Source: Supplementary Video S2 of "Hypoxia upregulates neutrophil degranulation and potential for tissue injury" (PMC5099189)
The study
The authors keep neutrophils from healthy volunteers in normal air (normoxia) or low oxygen (hypoxia, 3 kPa) for 4 h, with or without the stimulants GM-CSF and fMLP, collect the fluid around them (supernatant), and test what it does to human airway epithelial cells.

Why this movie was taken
It belongs to the tests of ciliary function. Primary normal human bronchial epithelial cells were grown at an air-liquid interface until ciliated; strips of them were exposed to neutrophil supernatant for 2 h, moved to a chamber slide and filmed with a high-speed video camera, 40x objective, 250-500 frames per second. There is one panel, greyscale transmitted light, with no fluorescent marker, printed clock or scale bar. The file has 984 frames, about half of them repeats; the playback rate relative to real time is not given. The file is not labelled with its condition, so which supernatant (normoxic or hypoxic, control or stimulated) was used is unsure.

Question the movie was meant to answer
How do the cilia beat, how fast and how well coordinated, after exposure to neutrophil supernatant?

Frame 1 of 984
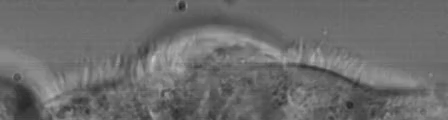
This is a strip of human bronchial epithelium seen edge-on, with ciliated cells pushing their apical surfaces into the surrounding fluid. Each ciliated cell carries a couple of hundred motile cilia, in which dynein arms burn ATP to slide the microtubule doublets of the 9+2 axoneme and bend the shaft. In healthy airway, a fast forward stroke and a slower, curled recovery stroke repeat at roughly 10 Hz or more, and fluid coupling between neighbours helps organise metachronal waves that carry mucus. Activated neutrophils release proteases such as elastase, and oxidants; other work shows these can slow cilia and injure or detach epithelial cells. The movie tests whether beating survives 2 h in neutrophil supernatant, though which supernatant is unknown.

The epithelium still bears cilia: upright, partly separate tufts line the apical edge on both flanks of a large dome, above granular cytoplasm. The shafts do not all lean the same way, which could mean different beat phases or poor alignment; one frame cannot separate these or show whether they move. The dome's crown is smooth, without clear cilia. It is probably a swollen or extruding cell, or a large bleb, but a fold of the cut strip could look similar.

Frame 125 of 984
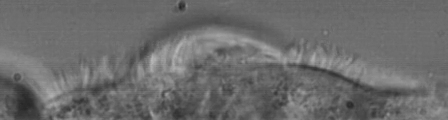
The cilia are beating: shafts change tilt and curvature while the cell bodies and cytoplasmic granules beneath them stay put, so the axonemes are bending rather than the tissue drifting. Dynein is therefore still sliding doublets with ATP after 2 h in supernatant. On the dome's shoulder a pose recurs in fewer than three distinct images, about 5-6 file frames, so roughly 22 beats pass in this interval, or more if whole strokes fall between images. Taken as camera frames that would mean 90 Hz or more, against 11-13 Hz for healthy cultured human airway cilia (PMC7307165), so camera frames were almost certainly skipped, evenly, and the rate in Hz cannot be read.

Long shafts also arch as a curved bundle across the dome's face. That amends the first note: this side is ciliated, so a ciliated cell or fold bulging outward now fits better than a bare bleb, although the crown itself still looks smooth.

Tufts along the middle of the far flank beat about as visibly as those on the dome's face. The shafts right beside the dome there, and the outermost shafts of the near flank, barely change pose, so beating is patchy. Some specks in the fluid are fixed, but out-of-focus particles wander back and forth, with no steady flow evident.

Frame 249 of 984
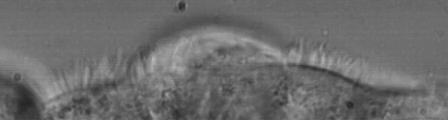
Ciliated cells on the dome's shoulder and in the dip beside it keep cycling their cilia. The shafts separate, lean toward the dome, straighten and regroup over fixed bases, and by the end the bundle in the dip has returned close to its starting pose. Such reversible bending, repeated about 22 times here, fits dynein-driven strokes rather than a lasting collapse of the cilia. The arched bundle on the dome's face also sharpens and fades regularly, so those cilia are beating too.

The far flank is beating as well, with a clear rhythm in its middle tufts. Its images nearly repeat every three, where the shoulder repeats slightly sooner, so the two cell groups run at different frequencies; because strokes may be missed, which is faster is unsure. Cells that differ in frequency cannot hold a fixed phase, and no wave can be followed from one flank to the other. The rounded tuft and upright shaft beside the far foot of the dome stay almost still. They may be stiff, or beating toward the viewer, so injury by supernatant cannot be inferred.

The dome and cell bodies keep their shape, but some twenty beats would last only seconds at a healthy rate, too brief to rule out slow swelling or extrusion.

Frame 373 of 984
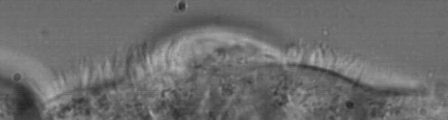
Ciliated cells on the near flank and the dome's shoulder continue to beat, with neighbouring bundles at different points in the cycle. On the shoulder, the tips lean in toward the dome, swing back and regroup about every 5-6 file frames, and the shafts end more upright and separate. Several fine shafts show across the dome's face and sharpen in turn, confirming that this side carries beating cilia. Cilia on the flat part of the near flank end shorter and blunter in outline, most likely because they are bending or tilting out of the focal plane, since shafts cannot shorten this fast.

The far flank stays active too: its middle shafts spread, lean and gather again over about twenty beats. Their sweep across the image is somewhat smaller than on the shoulder, which could be real or could reflect strokes aimed toward the viewer. The shafts next to the dome on that side remain nearly still. No continuous wave links the two flanks; the dome between them could interrupt fluid coupling, so this is not evidence of supernatant damage. The cell bodies and dome hold their shape.

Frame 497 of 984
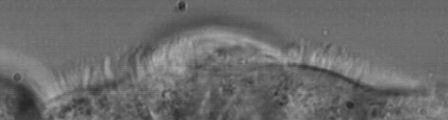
The cilia in the dip and on the dome's shoulder beat about 22 times here. Their shafts start fairly upright, fold together against the shoulder, reappear as separate bent shafts and swing back, and the same sequence recurs within fewer than three distinct images. The bases stay fixed, so this is dynein-driven bending, and the bundled pose is a brief phase of every beat rather than a pause or lasting clumping. With so few images per beat, the order of poses within one stroke cannot be trusted, so which swing is the power stroke remains unclear; the dome's bulge may also limit the sweep.

The shoulder's rhythm is as regular as before, which speaks against faltering dynein over these beats, though it says nothing about slowing without a time base.

On the flat near flank, tufts separate and regroup without following the dip's pose, so neighbours are often out of phase; no travelling wave is clear. The middle of the far flank keeps beating at its own rhythm, while its shafts beside the dome again hardly move. Cell bodies and dome are unchanged.

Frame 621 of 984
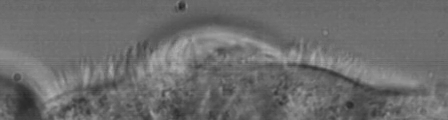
The cilia in the dip beside the dome complete some 22 beats. Early in the interval they fold onto the dome's shoulder as a tight bundle, arch outward and stand apart as separate shafts about every 6 file frames, several times in a row. Dynein activity must be switching between opposite sides of each axoneme to drive this repeated bend and reversal, so the bundling is a phase of the beat and not lasting adhesion.

The beat-to-beat timing is a little less uniform on the shoulder than before, but strokes of full size continue throughout, so nothing here suggests failing cilia. Slowing by supernatant is neither shown nor excluded.

On the near flank, a neighbouring tuft stands out repeatedly in these early beats, and does so when the shoulder shafts are spread rather than bundled. That run hints at a phase offset between neighbours, but over the whole interval their timing is no steadier than chance would give, so it is weak evidence of metachrony. The far flank's middle tufts keep beating, those beside the dome barely move, and the cell bodies and dome hold their shape.

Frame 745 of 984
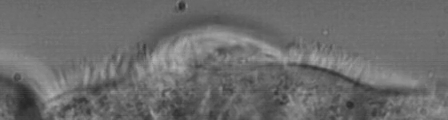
The ciliated cells in the dip beside the dome go on beating, about 22 times here. Their shafts gather against the dome's shoulder, then rise as distinct slanted shafts and stand nearly upright, and the same poses return within three distinct images. The bases and the cell beneath stay fixed, so the axonemes are bending and recovering under dynein at the same rhythm as at the start of the movie. Nothing in this rhythm indicates fatigue, and slowing by the supernatant cannot be judged without knowing the real time between images.

The near-flank tufts stand out in turn, sometimes as the shoulder shafts bundle and sometimes as they straighten. The outer, inner and dip tufts beat at similar frequencies in this stretch and look more in step than before, but such runs are also expected by chance when neighbours have nearly equal rhythms. Coupling may therefore be loose, or absent and only apparent.

The dome-face and far-flank cilia keep their own slightly different rhythm, which prevents a lasting phase relation with the shoulder. The shafts beside the far foot of the dome stay nearly still, and the dome and cell bodies hold their shape.

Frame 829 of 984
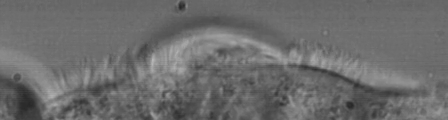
The ciliated cells in the dip beside the dome keep beating, with about 15 beats in this shorter interval. Their shafts arch toward the dome, settle as a slanted bundle on its shoulder, and stand up again as separate shafts within about three distinct images, then repeat. Each bundle differs a little from the last, as expected when many cilia of one cell move together but not identically. The bases stay fixed, so dynein is again bending and straightening the axonemes.

In the first beats a near-flank tuft stands out when the shoulder shafts are bundled, the opposite of its relation seen earlier. That shift weakens the idea of a fixed phase offset; neighbours whose rhythms differ slightly would drift in this way even without any fault.

Slender shafts on the dome's near face sharpen about every third image, probably by tilting into focus with each stroke. The far-flank middle tufts beat at a similar spacing, while those beside the dome show little visible sweep. The dome and cell bodies are unchanged.

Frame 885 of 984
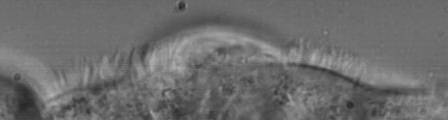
The ciliated cells in the dip beside the dome beat quickly and regularly here, about ten times. Their cilia slant onto the dome's shoulder, stand more upright as separate shafts, and slant again about every 5-6 file frames. Successive leans differ slightly in depth and tightness over fixed bases, as expected for repeated dynein-driven strokes. Because each beat is caught in fewer than three images, picking out more widely spaced images gives a false, slower swing.

The dome-face and middle far-flank cilia repeat close to every three images, a slightly different rhythm from the shoulder. Adjacent groups therefore keep a similar tempo but cannot stay in step for long. The far-flank rhythm is especially regular in this stretch, so those cilia are neither immobile nor erratic, although the shafts right beside the dome still hardly move.

A near-flank tuft gathers and fades from beat to beat with no constant relation to the shoulder leans, so its coupling remains uncertain. The cell bodies hold their shape.

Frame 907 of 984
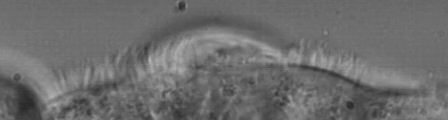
The ciliated cells in the dip beside the dome complete about four beats here. Their shafts fold into a long slanted bundle on the dome's shoulder and stand up again as separate shafts about every 6 file frames, then end gathered on the shoulder, still curved toward the dome. The bases stay put, as expected if dynein repeatedly bends and straightens the axonemes. Poses change markedly from one distinct image to the next, which fits beats sampled fewer than three times each and leaves the true frequency unmeasurable.

A near-flank tuft stands out on three successive beats, each time when the dip cilia are upright. Over these few beats the two neighbours share a tempo with an offset between them, as in local phase lag. Three beats are too few to show coupling, since cells with nearly equal rhythms also stay in step briefly by chance. A curved dome-face shaft stays visible through both lean and upright poses, so it adds no firm evidence of shared timing.

Far-flank tufts continue to beat away from the dome, with little movement beside it; the cell bodies and dome are unchanged.

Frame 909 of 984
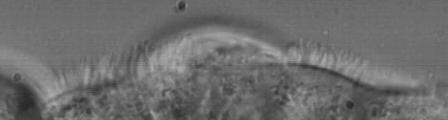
The ciliated cells in the dip and on the dome's shoulder are caught partway through a single beat. The compact bundle lying on the shoulder opens into long, separate curved shafts that stand taller beside the dome, while their lower ends stay in place. That is bending along the axoneme, with dynein moving the distal shaft over an anchored base. Some of the gain in distinctness may be shafts tilting into the focal plane. The step runs from lean to upright, but with over a third of a beat, or more, between consecutive images, it cannot show whether this belongs to the power or the recovery stroke, or even which way the shafts travelled in between.

A shift this large between consecutive distinct images would not occur at 2-4 ms per image if the cilia beat near 10 Hz, so it agrees with camera frames having been skipped.

The near-flank cilia also change tilt and stand out differently, so they too are moving. Far-flank tips beyond the dome regroup, and the cell bodies and dome are unchanged.

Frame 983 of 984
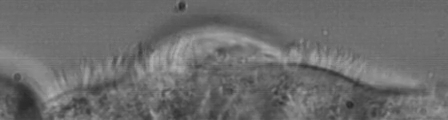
The ciliated cells in the dip beside the dome are still beating as the movie closes, about 13 times in this interval, so their dynein motors still have ATP and the axonemes still bend reversibly. Their shafts fold onto the dome's shoulder, open into separate curved shafts and fold again within about three distinct images, and end partly gathered. The shoulder's rhythm per image matches that at the start, so there is no sign of slowing or stopping within the recording itself.

Near-flank tufts still show slanted shafts and broader groups in turn, but their relation to the dip cilia is not constant, and no wave crosses the dome. Curved shafts on the dome's face sharpen repeatedly, probably tilting into focus with each stroke. The middle of the far flank beats regularly at its own rhythm, while the rounded tuft and upright shaft beside the dome have kept nearly the same pose throughout, as have the outermost shafts of the near flank.

The dome and cell bodies stay intact and in place. Beating clearly survives here in most of the ciliated edge, but its frequency in Hz and the supernatant's effect remain unresolved without a time base, condition label or control.

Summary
This human bronchial epithelium carries motile cilia, in which ATP-driven dynein slides microtubule doublets and an anchored base converts sliding into bending. In healthy airway, coordinated strokes move mucus. Here, cells beside, on the shoulder of and on the near face of a large apical dome beat without interruption after 2 h in neutrophil supernatant (frames 1-983). Their cilia lean onto the dome, bundle, straighten and separate over fixed bases about every 5-6 file frames, so bundling is a phase of each beat, not lasting adhesion. Most of the far flank beats too, with a somewhat smaller visible sweep. A few shafts, beside the far foot of the dome and at the outer end of the near flank, stay almost still throughout. Cell bodies and dome kept their shape from frame 1 to 983, with no cell seen detaching, though the movie probably covers only seconds. Out-of-focus particles wander without a steady flow.

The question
Partly. Ciliated cells clearly retain regular beating. On the shoulder it runs at about 0.37 cycles per distinct image, the same at the start and the end, or more if whole strokes fall between images. How fast this is in Hz is not answered: treating every distinct image as one camera frame gives 90-185 Hz, against 11-13 Hz in healthy cultured human nasal cells (PMC7307165). Camera frames must have been skipped evenly, and even the order of poses within a stroke is unsafe. Coordination is local. Shafts within a tuft move together, but shared timing fades within about one cilium's length along the edge. The shoulder differs in rhythm from the dome face and middle far flank (about 0.37 against 0.32 cycles per image), and relations between neighbouring tufts shift (for example 497-525, 745-761 and 887-905), no more steadily than chance. No metachronal wave was found across the strip, but a side view of so few images per beat could hide one. In the study's other cilia recording, also unlabelled, most shafts over two rounded cells are nearly motionless and only flanking patches beat, so this strip is the livelier of the two. With the supernatants unidentified, that contrast cannot be assigned to any condition. Beat frequency may also miss injury: in infected nasal cultures, neutrophils left frequency near 10-11 Hz while fewer areas kept beating (PMC7307165).

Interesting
First, the dome bulges above its neighbours, with beating cilia on its near face but none resolved on its crown. It could be a swollen or extruding ciliated cell, or a fold made when the strip was collected. I am confident of the bulge but not its cause. Longer imaging with membrane, junction and cell-death markers, compared with strips in plain medium, would separate these.

Second, nearly still shafts stand within a few cilia of vigorous ones. They may be stiff or injured, trapped against the dome, or beating toward the viewer. I am confident that they look still, but not why. Top-view high-speed imaging with tracer beads, then staining for dynein arms and basal-body orientation, would test this.

Third, neighbouring cell groups beat at slightly different frequencies, so their phases drift. That would explain the changing relation between tufts without any coupling fault; which group is faster is unsure because of the skipped frames. Frequency and phase maps from complete camera recordings, in plain medium and each supernatant, would show whether such patchiness is normal or caused by neutrophil products.

